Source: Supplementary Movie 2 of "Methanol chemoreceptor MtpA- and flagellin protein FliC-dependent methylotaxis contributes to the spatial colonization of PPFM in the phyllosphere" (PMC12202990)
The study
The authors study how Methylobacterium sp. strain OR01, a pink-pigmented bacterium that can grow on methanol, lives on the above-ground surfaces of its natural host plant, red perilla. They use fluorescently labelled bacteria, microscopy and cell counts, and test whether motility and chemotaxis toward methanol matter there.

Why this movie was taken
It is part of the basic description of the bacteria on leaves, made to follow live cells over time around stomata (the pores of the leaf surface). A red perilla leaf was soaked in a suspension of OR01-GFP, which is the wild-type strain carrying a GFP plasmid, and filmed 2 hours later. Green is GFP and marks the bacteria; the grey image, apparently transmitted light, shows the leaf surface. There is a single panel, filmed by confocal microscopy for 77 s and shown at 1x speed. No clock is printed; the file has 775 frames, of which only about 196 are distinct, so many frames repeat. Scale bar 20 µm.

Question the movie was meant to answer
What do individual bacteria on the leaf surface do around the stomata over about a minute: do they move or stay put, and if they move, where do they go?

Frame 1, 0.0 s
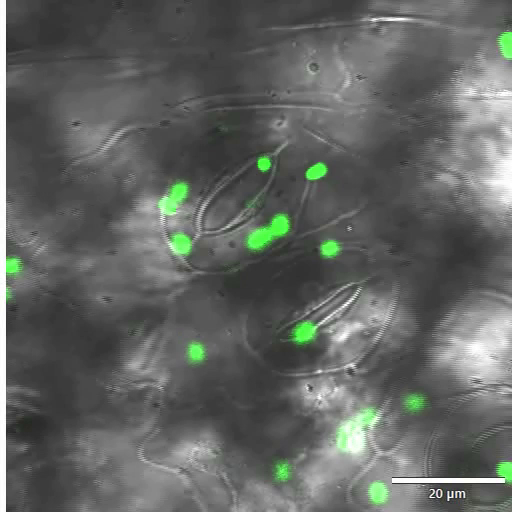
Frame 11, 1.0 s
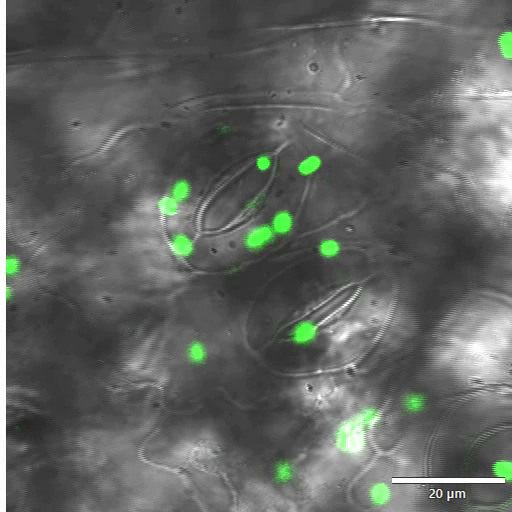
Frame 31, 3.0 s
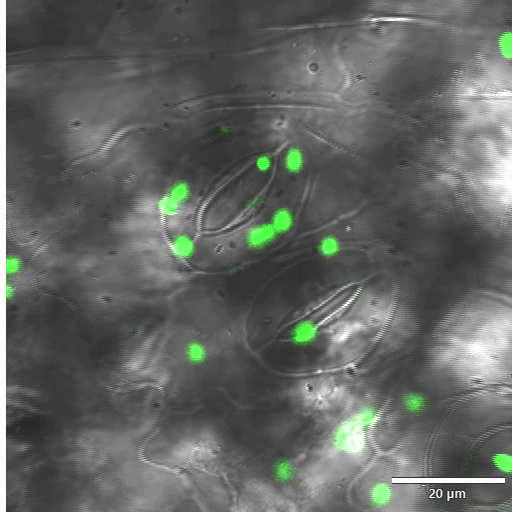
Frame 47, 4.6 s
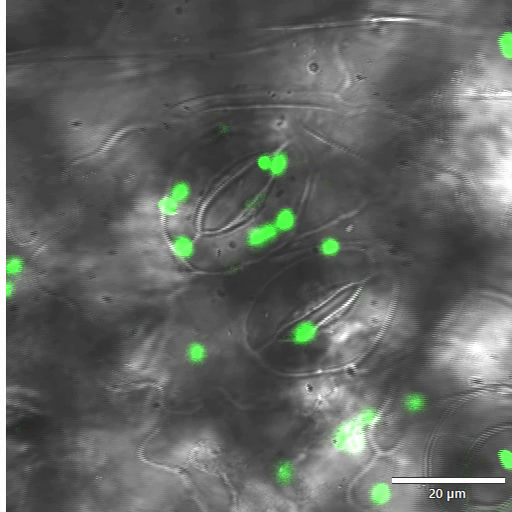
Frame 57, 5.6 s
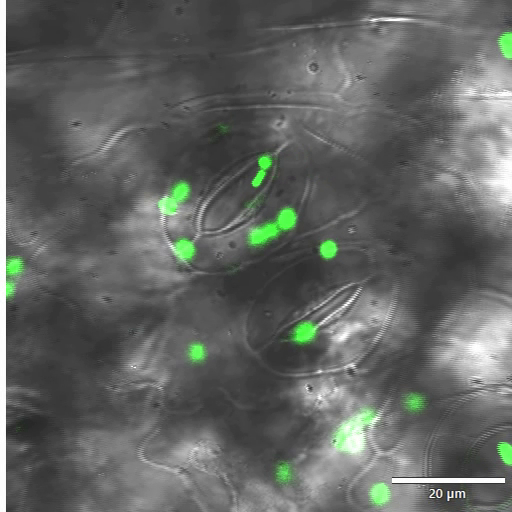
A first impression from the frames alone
Every entrant speeds up close to the pore, as in flow toward a sink. Seen: the traveller goes from about 1.7 to about 4 µm/s. The pair goes from 0.3-0.45 µm/s to about 2, with a rear jump of at least 4 µm/s. The last cell goes from 0.5-1.2 to about 2.4 µm/s. Speed rises with nearness to the pore in arrivals about 5, 41 and 67 s into the film. Inference: water drawn into an infiltrating stoma would accelerate particles toward the opening, but chemokinesis or release from surface drag could look similar. This is the main rival to swimming toward methanol.

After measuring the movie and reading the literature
Uneven final approach of bacteria to a pore
Of four bacteria entering one leaf pore, the two approaches that could be tracked well from slow motion sped up over the last few micrometres, a third was fast throughout, and at least two cells paused at the edge before crossing, so a simple steady suction is not shown.

Do bacteria speed up as they near a leaf pore, as if sucked in? The test that would decide, beads or flagellin-less cells beside an open pore, is absent from these movies, so the cause stays open. I tracked entrants on non-repeated scans and plotted speed against distance to the rim.

The observation holds in part. Of three usable tracks, two speed up: the last cell from about 0.5 µm/s at 8-12 µm to about 1.6 at 2-3.5 µm, and the leader of the pair from 0.4-0.5 to about 1.5 µm/s inside 4 µm. The first cell is fast throughout, with a weak trend (p = 0.22). Over its whole track the pair shows no correlation of speed with distance. The fourth entrant, the rear of the pair, was not measured alone. Settled cells jitter at 0.1-0.2 µm/s, so the motion is real. The largest steps, 4.6 and 6.0 µm/s, are single scans at the crossing, where the blob shrinks and merges with a static cell; some is likely motion in depth.

Steady sink flow is not supported. At the bend 4-5 µm out, the first cell goes at 1.2-1.9 µm/s and the pair mostly at 0.1-0.65. Two of four cells clearly pause at the rim: the last for about 1.6 s, the rear of the pair for about 1.4 s after its partner has crossed. The front of the pair slows; the first cell does not pause. Different heights above the leaf could give different speeds, so flow is weakened, not excluded, and fitful flow fits better.

Some measurements favour flow. Non-motile E. coli in movie 3 drift together at up to about 1 µm/s on a still leaf. The one that approaches a stoma, from 15 to 8 µm, rises from 0.18 to 0.43 µm/s. A neighbour, H, in the main movie drifts 2.3 µm leftward. Work on Perilla reports particles entering stomata passively and drop flow up to 2 µm/s. Against a purely passive account, flagellin-less cells were not found in stomata overnight.

The source paper reports the four entries and shows stills, with no leaf speeds. What is left as new is a small kinetic description: some cells at one pore approach faster at the end and pause at the rim. Hindered movement along a guard-cell lane with a holdup at the rim is my inference.

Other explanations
1. Steady flow into the pore, about 15% as sole cause. For: speed-up in 2 of 3 tracks; shared lane; the single approaching E. coli speeds up (n = 1). Against: different speeds at one place in 3 tracks; pauses in 2 of 4. Height above the leaf was not measured and could explain different speeds. Bead test not available.

2. Unsteady flow or a drying-film edge, about 25%. For: passive drift in movie 3; drift of cell H; published drop flow up to 2 µm/s and suggested stick-slip. Against: does not explain absence of flagellin-less cells; L2 and the tip cell stay put, though they may be stuck. No water film is seen.

3. Chemokinesis or methanol chemotaxis, about 15%. For: mtpA mutant occupies fewer stomata. Against: pause at rim in 2 of 4. No gradient or mutant movie on leaf.

4. Projection or tracking artefact: unlikely for the approach, which exceeds jitter; likely part of the single-scan crossing step, since blob area falls by about half.

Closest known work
Nearest opened: PMC8172645: gold nanoparticles in drops on Perilla frutescens; flow up to 2 µm/s (1 µm beads, on glass), suggested stick-slip, passive entry by stomata. Same plant and similar speeds; no bacteria, no tracks to a single pore.
PMC12202990 (source, opened): same entries as events; no kinetics found.
PMC6482241 (opened at keywords): Salmonella entry into lettuce with non-motile mutants; no approach speeds in passages read.
PMC7209104 (abstract only): model of chemotactic infiltration into stomata.
PMC10613068 (abstract only): methanol chemotaxis receptors in M. aquaticum 22A.
Left as new: only the speed and pause description for four cells at one pore.

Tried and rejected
Repeated frames removed. Two tracking runs failed on memory and were redone. First pair track mixed in a neighbour and was replaced; the pair is split by clustering one saturated blob, so lead and rear positions are approximate. Movie 3 registration shifts were at most 0.2 px. In the main movie, leaf drift was judged from settled cells only; the planned registration run failed. Movie 3 rejected as a no-entry flow control because no cell nears a visible pore (positions by eye, openness not established). My earlier statements that all four cells sped up and that neighbours 1-2 µm from the rim did not move were wider than the data and are withdrawn.

